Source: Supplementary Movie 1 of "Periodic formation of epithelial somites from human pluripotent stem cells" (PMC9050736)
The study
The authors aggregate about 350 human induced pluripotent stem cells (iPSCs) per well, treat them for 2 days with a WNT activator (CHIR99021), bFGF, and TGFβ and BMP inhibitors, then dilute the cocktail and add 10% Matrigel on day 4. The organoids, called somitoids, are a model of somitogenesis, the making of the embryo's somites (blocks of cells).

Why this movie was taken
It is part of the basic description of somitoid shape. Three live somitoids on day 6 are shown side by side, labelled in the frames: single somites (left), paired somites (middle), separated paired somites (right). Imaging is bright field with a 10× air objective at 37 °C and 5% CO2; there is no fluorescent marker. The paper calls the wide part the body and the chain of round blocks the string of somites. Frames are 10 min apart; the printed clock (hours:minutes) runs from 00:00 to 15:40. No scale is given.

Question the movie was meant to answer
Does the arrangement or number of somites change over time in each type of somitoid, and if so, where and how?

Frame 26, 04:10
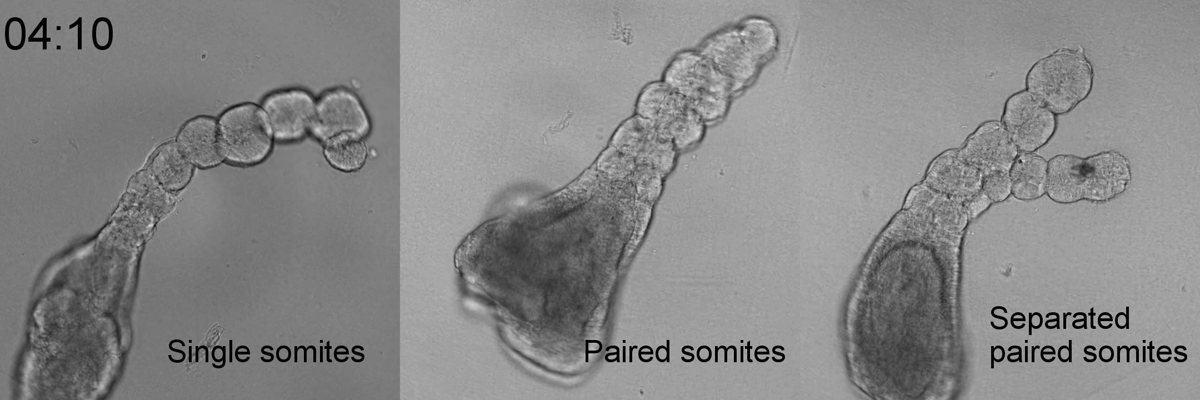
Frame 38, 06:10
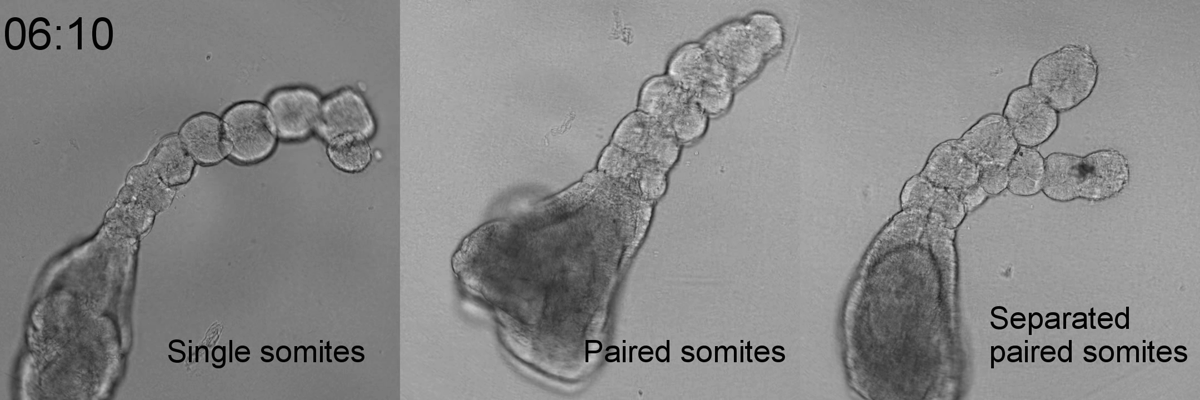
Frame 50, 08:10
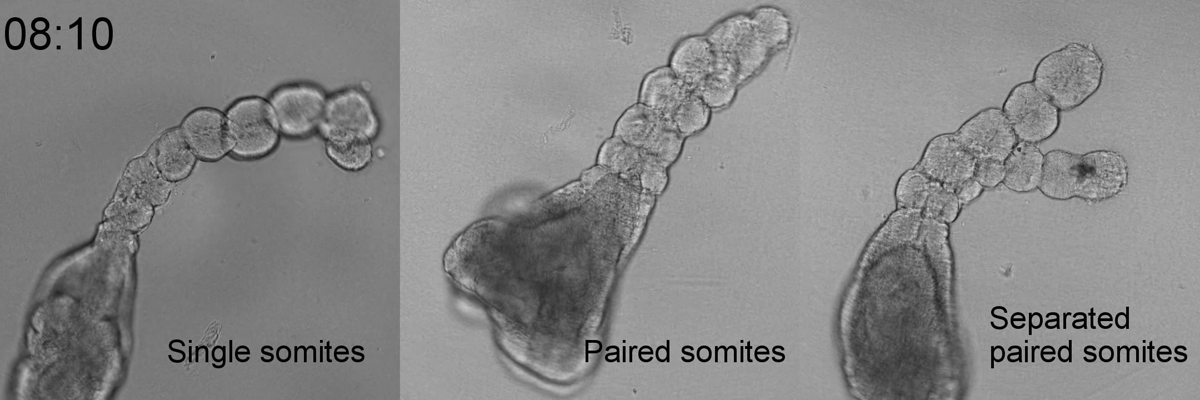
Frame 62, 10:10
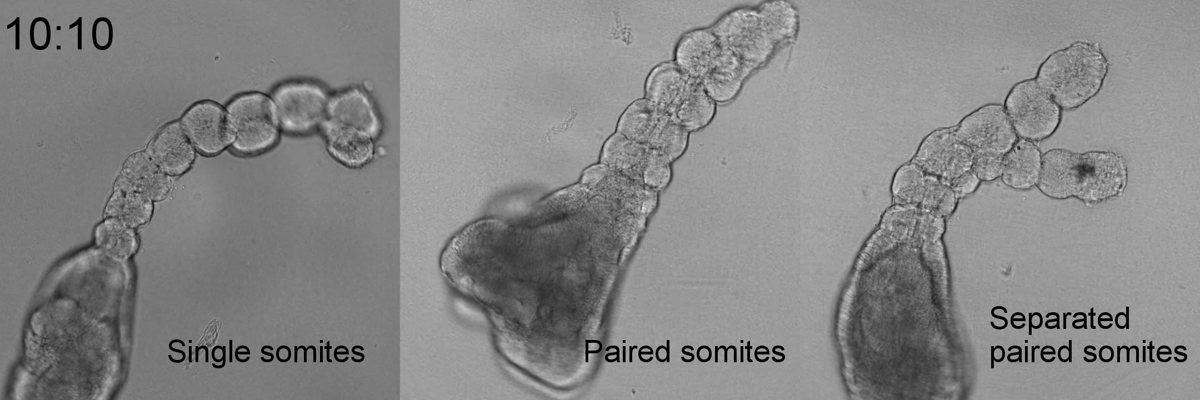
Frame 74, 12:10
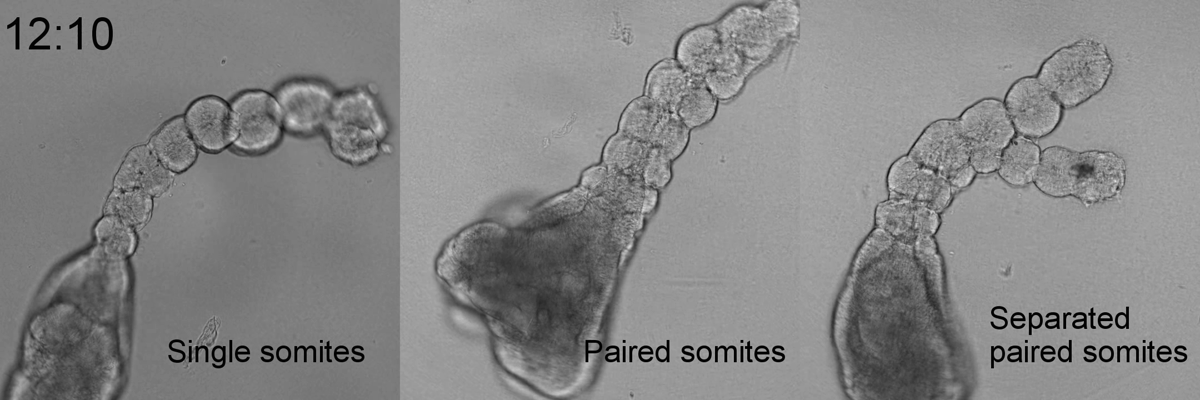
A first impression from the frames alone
The dense core changes from a blunt dome to a tapered tongue that enters the neck midline between the forming left and right blocks. Seen: at the start the core has a rounded, sharply outlined front and undivided pale tissue lies ahead of it. From about 06:10 a line runs along the neck midline before the transverse clefts. By about 08:10-12:10 the core front is a narrowing cone, and darker midline tissue separates the newest flank blocks. Known: in embryos, axial tissue separates the left and right paraxial mesoderm. Inference: the two rows may be imposed locally by an advancing axial (possibly neural-like) tissue. They need not come from the older fork unzipping. This would make left-right division and segmentation separable steps. An alternative is that the core stays still and is exposed as the pale tissue is used up.

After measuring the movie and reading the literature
Dense organoid core narrows between paired blocks
In the one human somitoid of this type that was filmed, the dark core changes from a round dome to a cone between the newest left and right blocks, mainly by narrowing and stretching where it is, and a dividing line can be seen in the neck before the visible core changes shape.

The somitoid body is a dense core wrapped in paler presomitic tissue that is cut into blocks at the neck. The first reader saw the core of the separated-pair somitoid change from a dome to a tongue between left and right blocks, and suggested that advancing axial tissue divides the rows. Whether the core causes pairing cannot be tested here: there is one such organoid, no marker and no perturbation.

The shape change is real in that organoid (1 of 1). Between the core's dark rims, width on one row was 45 px at frame 2, 52 at 14, 43 at 26, 25 at 62 and 16 at 95; rows further back narrow less, so the front becomes a cone. Debris stays put and about equally sharp. The paired panel shows no such change: a wedge is there from the start.

Advance is not supported, though not fully excluded. Tracked apex tissue moved 2 px along the vertical in over 11 h, sharing a 22 px sideways shift with the core, while tissue ahead moved forward and tissue behind moved back. The core's material narrowed by 24% and lengthened by 34%, so it is not merely uncovered. Against this, a darkness contour moved forward about 10 px late, the apex gained 7 px on the left flank, and the narrowing is one-sided, so rotation may contribute.

A line in the neck is clear by eye at 02:10, not 06:10, before its cleft (about frames 29-35) and before the visible core narrows. My contrast index failed to date it. So the visible shape change did not start that division, but a thin process unseen in bright field could already be there. The single-block somitoid's core also looks more conical late, yet its blocks stay single (by eye).

Tissue identity is inferred from one other, paired, fixed somitoid: a narrow SOX2-positive spike enters the neck midline in middle slices, while the front is blunt above and below. The paper reports SOX2 and BRACHYURY double-positive cells between pairs, calls them NMPs, finds no continuous neural tube, and draws this tapering core in Fig. 1l. The anatomy is published; the time course was not found in what I read. Neural tissue flanked by somites is known from other human models; convergent extension is proposed for gastruloids (abstract only).

My reading: an NMP-rich core narrows in place between rows already dividing (about 60%). Live SOX2/TBX6 imaging in 3D, with removal of the spike, would decide. Modest interest.

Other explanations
1. ADVANCING AXIAL TISSUE IMPOSES THE DIVISION (first reader). For: dark axial tissue lies between the newest blocks in the separated and paired panels and in Movie 3; the late darkness contour moves forward about 10 px; apex +7 px on the left flank. In the paired panel a point at the wedge front moves forward 14 px ((625,190) to (634,176)), but the right flank beside it moves 12 px too ((650,205) to y=193), so no clear relative advance on that side; the left flank point goes back 16 px ((560,205) to y=221). Against: apex material stays put; the line is visible while the visible core is still a dome; the single-type core also looks more conical, yet its blocks stay single (1 of 1, by eye, partly out of focus). Caveat: a thin spike invisible in bright field could already be in the neck. About 15%.

2. CORE STATIC AND MERELY UNCOVERED. For: apex fixed, tissue ahead leaves as blocks. Against: core material changes shape (-24%, +34%). About 10% as the whole story.

3. PROJECTION OR ROTATION reveals a cone already there. For: blunt and spiked outlines coexist at different depths in Movie 3; narrowing is one-sided. Against: both rims stay traceable and the change takes over 9 h. About 15%, not excluded.

On separate points: the early line may be only a pair boundary or crease, which bright field cannot settle. Neural identity is unlikely (5-10%): the paper finds no continuous tube and a neural cluster below 0.1%.

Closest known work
Nearest: PMC9050736 (source; opened). Same: NMP core tapering between new left and right somites (Fig. 1l, Movie 3). Left as new: only the time course in one organoid (dome to cone by narrowing in place, line before visible shape change).

PMC12717004 (human trunk-like structures; passages opened): live-imaged SOX2/TBXT NMPs, neural tube and somites co-develop, neural tract forms from merging cysts; differs in having a true neural tube; no core-narrowing measurement in the passages read.

PMC11469962 (human RA-gastruloids; passages opened): SOX2+ neural tube flanked by paired somites; differs in tissue and treatment.

PMC13555414 (somitoids, media and knockouts; passages opened): nothing on a midline core in those passages.

PMC10866519 (gastruloid elongation by convergent extension; abstract only, not opened): same kind of narrowing and lengthening for whole gastruloids; not about a core between somite rows.

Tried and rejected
Threshold mask of the core: widths erratic because the mask merged with the wall; its front retreats from y=230 to 260. Ray-traced front: snapped to the outer wall in the overlay; apex y scattered 226-241. Smoothed-darkness contour: mixes neck shading with core; it retreats early and moves forward late, so it counts weakly against a fixed front. Midline-contrast index: high at frame 2 where no line is clear by eye, so it cannot date the onset. Movies 4 and 5 as repeats: core front not resolved. Neural identity: rejected on the paper's markers.

